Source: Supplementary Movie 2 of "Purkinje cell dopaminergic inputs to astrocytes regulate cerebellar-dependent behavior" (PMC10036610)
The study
The authors examine dopamine signalling in the mouse cerebellum, including whether dopamine D1 receptors influence Bergmann glial cells (the main astrocyte type of the cerebellar cortex), using acute brain slices, imaging, electrophysiology and behaviour.

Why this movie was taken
It is part of a set of slice recordings testing how a D1 receptor agonist, SKF83822, acts on spontaneous calcium signals, and where any calcium comes from. Bergmann glia express the calcium sensor GCaMP6f from a viral vector with an astrocyte promoter (gfaABC1D); grey level is its fluorescence, brighter when calcium rises. The slice was incubated with 2-APB, used here to block IP3 receptors (calcium release from internal stores). SKF83822 was added to the bath after a 2-min baseline. Single panel, camera image of a live slice, 10 min in total; the methods give 1 frame per second for slow spontaneous signals. About half of the 599 frames in the file are distinct. No clock, labels or scale bar are visible in the frames checked.

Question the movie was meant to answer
With 2-APB present, how do calcium signals in Bergmann glia compare before and after the D1 agonist is added?

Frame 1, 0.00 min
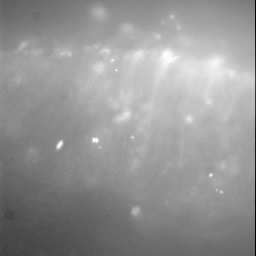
The tissue is the outer cerebellar cortex, where Bergmann glia span the molecular layer. From cell bodies beside the Purkinje cells, they send radial processes to the pia, where endfeet form the brain's limiting border; fine side branches wrap Purkinje cell synapses. Here bright endfeet probably line the slice edge, with faint processes descending from them, the clearest from the brightest swelling. The dimmer deep tissue may approach the Purkinje and granule cell layers, but I cannot place that boundary or identify somata confidently.

In astrocytes generally, Gq-coupled receptors make IP3, which opens IP3 receptors on the endoplasmic reticulum; calcium can also enter across the plasma membrane. D1 receptors classically raise cAMP through Gs, and SKF83822 is known to favour that route, so any calcium response needs a further link. 2-APB tests whether that link requires IP3 receptors, although it also affects store-operated and TRP channels.

The slice is now in baseline, with 2-APB present and no agonist. GCaMP6f brightness varies between processes, but one frame cannot separate resting calcium from sensor expression or an ongoing transient. The sharp, compact spots lack radial processes and are probably autofluorescent or damaged material, so the processes and endfeet are the places to watch.

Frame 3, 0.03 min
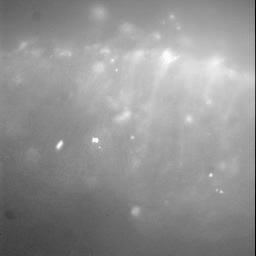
The Bergmann glia show no calcium event in these two seconds of baseline. The descending process keeps its outline and contrast, and the neighbouring endfeet along the pial edge keep their shape. The tissue dims by about 1.5%, and compact spots without glial shape dim too, so this is probably the start of bleaching rather than calcium falling in the cells. The brightest endfoot sits near the top of the recorded brightness range, so a further rise in its core could be hidden for now.

The steadiness argues against a fast transient in the processes, but does not settle why the endfoot is bright. In astrocytes generally, slow store-dependent transients often last several seconds or more, so a plateau could look just as flat as high sensor expression or raised resting calcium. Nor can such a short quiet stretch be credited to 2-APB, since spontaneous Bergmann glial events may be sparse even with IP3 receptors working. It gives only a starting level for each process, before any agonist.

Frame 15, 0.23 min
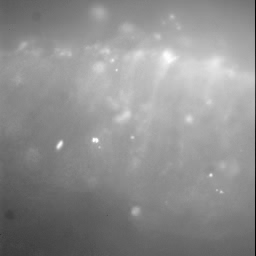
The Bergmann glia remain quiet through another 12 seconds of baseline. No endfoot or process rises above its surroundings, and no calcium wave moves along a process. The tissue fades by about 2.5%, but most non-glial compact spots fade similarly, which fits early bleaching rather than calcium falling in the glia. The descending process keeps its contrast against the tissue beside it.

This steadiness makes an ongoing transient of a few seconds a less likely reason for the bright endfoot. Strong sensor expression, raised resting calcium or overlapping processes now seem more probable, although a much slower plateau is still possible, and the core is still too close to the brightness ceiling to report small rises.

The quiet fits blocked IP3 receptors, but without a drug-free comparison it could equally reflect a low spontaneous event rate. It also applies mainly to events large enough to fill an endfoot or process. In astrocytes generally, many calcium signals are confined to fine branches, and here out-of-focus light from the slice could hide them.

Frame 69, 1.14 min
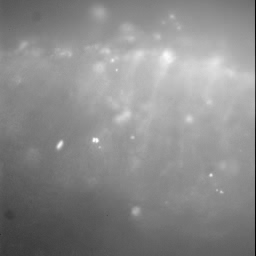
Two local calcium transients probably begin and end during the baseline, while most of the Bergmann glia stay quiet. At about 0.67 min a small site on the pial border, beside a compact spot, gains roughly 10% in GCaMP6f signal within a few seconds, then decays in steps over the following half minute. From 0.92 min a patch just beyond the pial edge brightens by a similar amount and peaks at about 1.1 min. Their neighbours stay level, so a lighting change cannot explain them. The first is probably an endfoot or a fine branch near it. The patch may be endfeet on a part of the surface slanting out of focus, or another labelled cell.

Over the first 50 seconds the small pointed extension of the brightest endfoot fades gradually, by about 6% relative to the tissue, leaving the endfoot rounder. That could be a slow local calcium fall or a slight focus shift. The endfoot core stays bright, which favours strong expression or raised resting calcium over a single transient.

Some calcium activity therefore survives in 2-APB before any agonist. In cortical astrocytes lacking the main IP3 receptor, IP3R2, small sporadic transients also persist [PMC12293227], so residual release or calcium entry is plausible here. No event spreads along a radial process.

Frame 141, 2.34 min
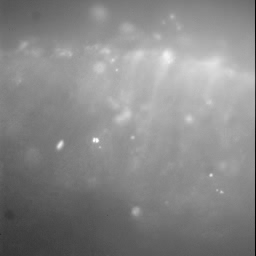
The Bergmann glia cross the nominal time of agonist addition without a shared calcium response. The patch beyond the pia returns to its earlier level by about 1.3 min, so calcium there was probably cleared within some 20 seconds. Small local rises continue: a blurred area outside the far end of the broad endfoot region gains about 4% from 1.9 min, before the agonist is due, and fades over about 25 seconds.

The clearest change in an endfoot is in the neighbouring broad region. From about 2.2 min a narrow strip along the pial border becomes about 3% brighter and better defined and is still raised at the end. It could be calcium rising in adjoining endfeet, although the process beneath shows no matching rise and a compression update could sharpen the border in the same way. Its size is within the range of the spontaneous events seen during baseline.

The strip rises only about 10 seconds after the 2-min mark, when SKF83822 may still be washing in and penetrating the slice, so the timing alone does not tie it to D1 receptors. Nor can the quiet elsewhere yet show that 2-APB prevents a response.

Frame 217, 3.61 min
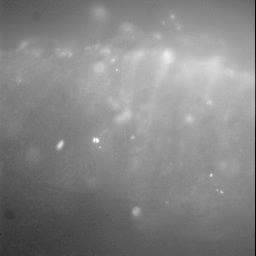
The Bergmann glia show only small, separate calcium events in the first 1.6 min after nominal SKF83822 addition. The bright strip in the broad endfoot region peaks at about 2.4 min and loses roughly half its gain by about 2.8 min, a course that fits a weak local transient as well as an optical change. Near 2.45 min a diffuse area just outside the pia, between this region and the brightest endfoot, brightens by about 6% for 10 seconds. A tiny site deep below the broad endfoot rises by about 7% for 8 seconds around 2.5 min. Weaker flashes follow outside the pia at 2.8 min and at deep sites at 3.2 and 3.5 min. Each stays local, and neither the radial process nor its bright endfoot joins in with a lasting rise.

The flashes are brief and at different sites, which argues against a slow focus shift, but I can trace none of them to a radial process. They could be fine branches, or endfeet lying out of focus.

The agonist has probably begun to reach the superficial glia. The absence of a shared rise fits a D1 calcium response that needs IP3 receptors. However, GCaMP6f does not report cAMP: D1 receptors could be active without raising calcium, and this movie alone cannot show that a response was blocked.

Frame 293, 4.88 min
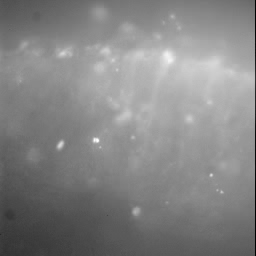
Local calcium activity becomes more frequent in the tissue, though the Bergmann glia still do not respond together. At about 4.05 min a round, blurred body deep in the slice brightens by about 13% for some 10 seconds, having flashed weakly at 3.2 min. At 4.5 min a compact cluster on the pial border, well away from the brightest endfoot, rises by about 17% and holds, the largest event so far. At 4.75 min a short, radially aligned streak deep below the cluster flashes by about 6% for 8 seconds, probably a stretch of a fine glial process. Nearby compact spots stay steady, so illumination is not the cause.

The brightest endfoot also changes, more slowly. Between about 3.8 and 4.9 min one flank gains about 7% and the core about 3% relative to the tissue, with hardly any rise in the process below. A gradual local calcium rise is likely, since sideways drift is far too small to explain it. The faint ring beside the process strengthens by about 3% over the same period and may be glial membrane around an unlabelled cell body.

Small events now number about ten a minute, against two or three in baseline. That could be a delayed effect of SKF83822 through residual store release or calcium entry, or a drift in spontaneous activity. One slice without a vehicle control cannot decide.

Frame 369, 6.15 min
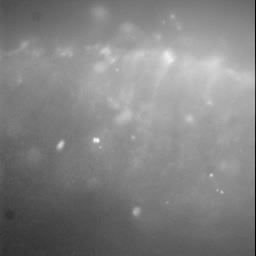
The small pial cluster ends its event: its GCaMP6f signal falls steeply at about 5.0 min and then stays low. It was bright for about 30 seconds. A sharp rise and fall at one site makes a local calcium transient much more likely than a focus shift. If these are Bergmann glial endfeet, calcium was probably pumped out or taken back into stores. The signal neither spread to adjoining endfeet nor recurred.

Other sites fire repeatedly. A point on the pial border next to the brightest endfoot, which stirred weakly at 4.8 min, flashes by about 7% at 5.2 min, more weakly at 5.6 and again by about 6% at 6.04, each time for roughly ten seconds. A spot in the tissue beneath the cluster flashes by about 6% at 5.5 min, and the deep blurred body flickers again at 6.0. Repeated firing from the same place suggests a local calcium source that refills or re-opens, as in astrocyte microdomains elsewhere, rather than noise.

The brightest endfoot reaches its slow peak at about 5.1 min and is still slightly raised at the end, while its process shows no matching rise. The ring beside the process fades again, so it was temporary, though its identity stays uncertain. These asynchronous events show that some calcium activity persists in 2-APB, but neither its source nor any link to D1 receptors is established.

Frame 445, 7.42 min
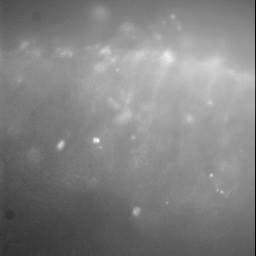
Scattered calcium events continue more than five minutes after nominal SKF83822 addition, still without a shared rise. The spot beneath the pial cluster flashes again by about 8% at 6.3 min and by about 5% at 7.1. At 6.95 min two widely separated sites brighten within seconds of each other: the pial border on the far side of the cluster from the brightest endfoot, by about 11%, and the deep blurred body, by about 8%. At 7.3 min a patch beyond the pia rises by about 10% and decays over some 15 seconds, while a small deep site rises by about 6%. With many sites active, such coincidences are expected and do not show a wave, because the tissue between them stays level.

Beside a row of compact spots, a short curved strand gains about 4% abruptly at 7.0 min and stays raised to the end. It could be a fine glial branch with a sustained calcium rise, since the neighbouring spots stay steady, but I cannot trace it to a radial process.

The brightest endfoot has lost most of its slow rise, its process shows none, and the pial cluster does not fire again. Sparse, unsynchronised, partly recurrent signals fit residual release from stores, calcium entry or spontaneous activity better than a strong D1-driven response across the glia. The lack of spread remains consistent with IP3 receptor block, without proving it.

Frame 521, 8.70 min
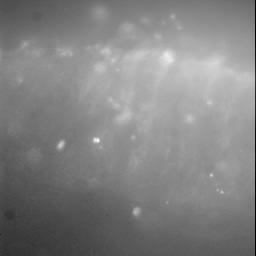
Local calcium events persist more than six minutes after nominal SKF83822 addition, while radial processes and large endfeet show no shared rise. At 7.54 min a diffuse area outside the pia, between the brightest endfoot and the broad endfoot region, brightens by about 8%, near where one flashed at 2.45 min. At 7.6 min a small site near the row of compact spots rises by about 7% for several seconds. The curved strand beside those spots stays raised until about 8.3 min and then falls, so it was up for well over a minute, slower than the other events and perhaps a sustained rise in a fine branch.

The point on the pial border next to the brightest endfoot fires again, by about 8% at 7.9 min, lasting about 15 seconds. It has now flashed several times since 4.8 min, so it is a recurrent site, probably part of an endfoot that repeatedly admits or releases calcium and then clears it. The brightest endfoot and its process do not follow it.

A patch beyond the pia, close to the one that fired at 7.3 min, rises by about 14% at 8.7 min and is at its peak as the interval ends, so its duration is not yet known. These events still suggest residual store release, calcium entry or spontaneous activity rather than a shared D1-driven response, but without a 2-APB-free comparison the movie cannot show that IP3 receptor block prevented one.

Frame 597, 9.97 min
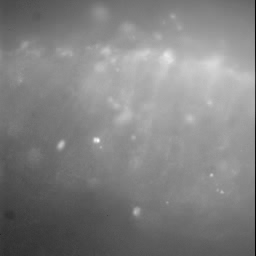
The Bergmann glia near the end of the recording without a shared calcium rise nearly eight minutes after nominal SKF83822 addition, but local activity continues. The patch beyond the pia falls by about 8.85 min, a transient of under ten seconds at half height. A small site in the tissue below the pial cluster flashes by about 5% at 9.4 min. Two slower changes involve the border itself: the strip beside the brightest endfoot strengthens by about 5% from 8.9 min, and the broad endfoot region gains about 3% from 9.5 min; both are still raised. If these are adjoining endfeet, calcium may have risen slowly there. No clear rise runs down the processes below, and the slow loss of focus in this slice leaves some doubt.

Events gaining more than 5% came about as often before as after the agonist, two in the last 1.5 min of baseline and thirteen in the next 7.5 min. Smaller events became more frequent, from two or three a minute to about eight, mainly after 4 min. Some come from sites that fire repeatedly, in one slice, so this is weak evidence for a D1 effect, and a slow drift in activity could produce it. The lack of any spreading response fits a D1 calcium signal that mainly needs IP3 receptors. Proving that needs matched recordings without 2-APB and without agonist, and 2-APB also alters store-operated entry, raising or blocking it depending on dose [PMC7460636].

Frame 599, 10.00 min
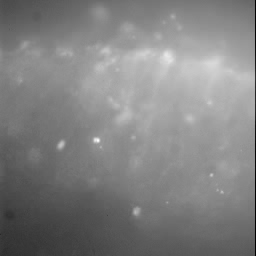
The Bergmann glia show no new calcium event in the final two seconds. The brightest endfoot keeps its GCaMP6f signal, and its descending process and the short strands beneath the pia hold theirs to within about 1%, with no gain in definition.

The adjoining pial strip stays at its raised level, at most creeping upward by a fraction of a percent. The slow local rise suspected there therefore remains open at the end, and so short an extension cannot tell a calcium plateau from a gradual optical change. The better evidence for calcium signals in this slice comes from the sites that rose and fell within seconds to half a minute, above all the pial cluster at about 4.5 to 5.0 min and the pial point that fired repeatedly.

No shared response to SKF83822 is visible in 2-APB, which is consistent with a need for IP3 receptors but does not demonstrate it. Local activity does continue to the end, so 2-APB has not silenced calcium signalling altogether.

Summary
Bergmann glia send radial processes through the molecular layer to endfeet at the pia. In astrocytes generally, IP3 receptors release stored calcium, while other channels admit it from outside. Here GCaMP6f reported calcium with 2-APB present to block IP3 receptors. During baseline (0 to 2 min) most glia were quiet, but a pial border site flashed at 0.67 min and a patch beyond the pia at 1.1 min, each by about 10%. After nominal SKF83822 addition at 2 min, no calcium rise spread through the glia. Local events continued and became more frequent from about 4 min: a deep round body at 4.05 min, a pial cluster that rose by about 17% from 4.5 to 5.0 min, a pial point beside the brightest endfoot that fired repeatedly between 4.8 and 7.9 min, a pial border site at 6.97 min, and patches beyond the pia at 7.3, 7.5 and 8.7 min. The brightest endfoot stayed bright throughout, probably from strong expression or raised resting calcium, with a slow rise on one flank between about 3.8 and 5.1 min. The whole tissue dimmed by roughly 13%, largely bleaching, and lost a little focus.

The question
The movie answers this partly. With 2-APB present, Bergmann glia showed no shared or spreading calcium response before or after the agonist (for example at 1.14, 4.88, 7.42 and 10.00 min); signals stayed local and mostly lasted seconds to half a minute. Events above 5% came at similar rates: two in the last 1.5 min of baseline and thirteen in the next 7.5 min. Smaller events (above 3%) rose from 2.7 to 8.4 per minute, mostly after 4 min, a change that could be a residual agonist effect or drift in this single slice. In the study's companion recording without 2-APB, the tissue was far more active: events above 8% came about ten times a minute before the agonist and twelve after, and one flare covered a broad area for several seconds at about 3.5 min. Here such large events were absent in baseline and came less than once a minute afterwards. Because slices and image quality differ, this contrast is suggestive. It fits 2-APB suppressing calcium signals generally, including before the agonist, and is consistent with a D1 response that needs IP3 receptors, but does not prove it.

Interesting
First, the pial cluster brightened alone, still high at 4.88 min and dim again by 5.10, while the pial point beside the brightest endfoot fired at about 4.8, 5.2, 5.6, 6.0, 7.0 and 7.9 min. If these are endfeet, they may control calcium independently, through incomplete block or calcium entry. I am confident these are real local transients, but not of their source. In cortical astrocytes lacking IP3R2, small sporadic transients also persist [PMC12293227]. Repeating this in IP3R2-knockout glia, with and without external calcium, would test it.

Second, small events became more frequent only about two minutes after the agonist, at 4 min and later. Slow drug penetration, D1-driven calcium entry, an effect of 2-APB on store-operated channels, which it can raise or block depending on dose [PMC7460636], or plain drift could each explain it; confidence in a D1 cause is low. A vehicle control in 2-APB would separate these.

Third, patches beyond the pia flashed at 1.10, 2.45, 7.3, 7.5 and 8.7 min and each returned to its earlier level. Their rapid rise and decay favour living cells with changing calcium over drifting material. They could be endfeet on a surface slanting out of focus, or other labelled cells; confidence in their identity is low, and pial and glial markers with confocal imaging could identify them.

